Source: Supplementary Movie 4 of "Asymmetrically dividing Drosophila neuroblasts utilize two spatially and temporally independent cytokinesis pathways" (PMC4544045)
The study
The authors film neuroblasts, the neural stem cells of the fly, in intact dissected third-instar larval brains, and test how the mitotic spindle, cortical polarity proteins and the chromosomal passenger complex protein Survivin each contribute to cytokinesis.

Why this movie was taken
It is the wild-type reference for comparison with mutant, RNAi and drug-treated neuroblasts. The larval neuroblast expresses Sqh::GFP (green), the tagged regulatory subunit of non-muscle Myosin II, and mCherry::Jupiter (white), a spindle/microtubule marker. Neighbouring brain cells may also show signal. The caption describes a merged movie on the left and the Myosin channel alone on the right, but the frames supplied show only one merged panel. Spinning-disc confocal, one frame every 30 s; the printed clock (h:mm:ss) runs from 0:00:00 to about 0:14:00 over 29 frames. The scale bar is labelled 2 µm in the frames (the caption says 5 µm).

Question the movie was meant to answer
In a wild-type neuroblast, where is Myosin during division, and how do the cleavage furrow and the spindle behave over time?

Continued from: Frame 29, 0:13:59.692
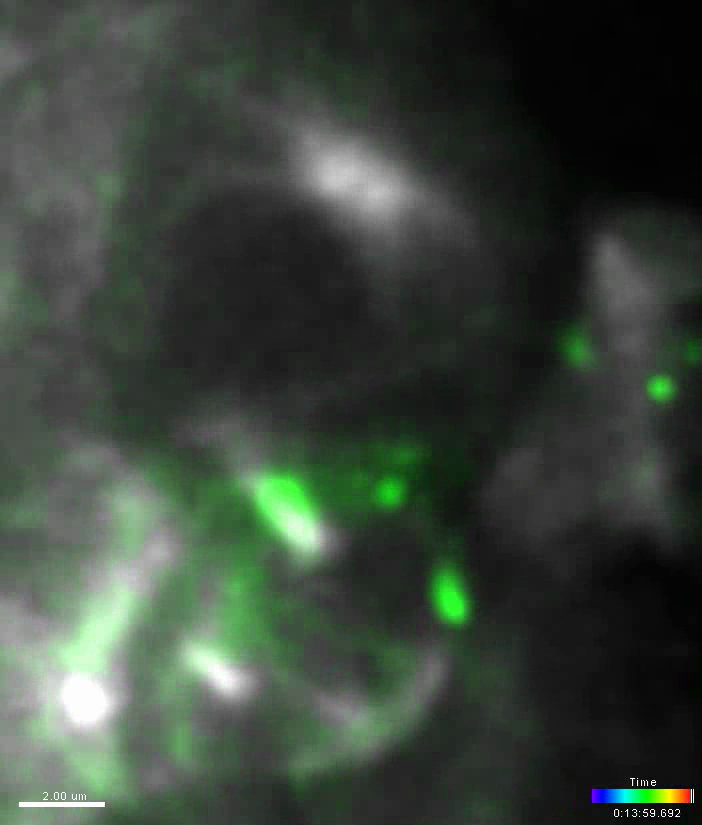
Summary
A neuroblast divides unequally by coupling a polarised actomyosin cortex to its spindle. At 0:00 it was probably in late prophase, with two asters and thin, uneven cortical Myosin. Its cortex rounded by about 1:30 while apical Myosin rose by about 70%, and a bipolar spindle assembled by 3:30. The spindle briefly rocked and settled, probably in metaphase, by 5:30, while Myosin still lined both poles. Around 6:00–7:00 the half-spindles shortened toward the poles and the spindle lengthened, consistent with anaphase. Myosin left the apical cortex and formed a basal cup, then by 7:30 a basally shifted, already constricting band. The ring closed fastest from 7:30 to 8:00 (about 2 µm in 30 s), when a compact central bundle became clear, and nearly closed by 9:30. By about 10:30 its Myosin had gathered into a midbody-like structure. At 14:00 this still lay between a large neuroblast and a small GMC, with nuclei probably re-formed; abscission was not seen. Polarity cues and anaphase microtubules probably start the furrow together, and the spindle is needed to complete it.

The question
The movie clearly answers where Myosin goes and how furrow and spindle behave in this one cell. Myosin lines both poles through metaphase, apically strongest near 2:00, clears apically first (by 7:00), concentrates in a basally shifted band (7:30–8:00), narrows to two spots beside the spindle (9:30), and persists at the midbody (14:00). The furrow lies basal to the spindle's midpoint, while the central spindle becomes a compact bundle that later loses microtubules. It only partly addresses cause: constriction precedes a compact bundle, but another wild-type neuroblast of this study already has Survivin at the spindle equator at the Myosin-cup stage, and lateral Myosin enrichment depends on centralspindlin and Pebble (PMC5680339). A spindle-less neuroblast of this study clears Myosin apically and starts a basal furrow that reopens, so polarity can initiate but not finish. No polarity, DNA or Survivin marker is present here, and basal clearing is blurred by neighbouring Myosin.

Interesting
First, Myosin reappears faintly along the neuroblast's flanks from 8:30, is strongest near 10:00–10:30, and fades by 11:30, as the nucleus rounds up. The reappearance is fairly certain. Its source is not shown here, but the timing matches the efflux that photoconversion traced to the ring in other neuroblasts (PMC5569077). A nuclear envelope marker with tagged Pebble would test whether nuclear reassembly ends it in this cell.

Second, a compact Myosin spot lies on the basal, then GMC, cortex from 7:00 to 14:00, close to where one faded by 2:30. A second bead rides with the furrow edge from 8:00, separates by 10:30 and shrinks. Rods carrying Myosin and Jupiter persist among presumed progeny. They may be old ring or midbody remnants passed to GMCs. I am moderately confident for the rods, less for the spots. Septin or Pavarotti co-labelling over successive divisions would test this.

Third, the midbody tilts off the division axis after closure, with Jupiter brighter on its GMC side. Unequal daughter forces or asymmetric bundle disassembly could explain this, but so could focal tilt; confidence is low. Volumetric imaging and neighbour ablation would help.

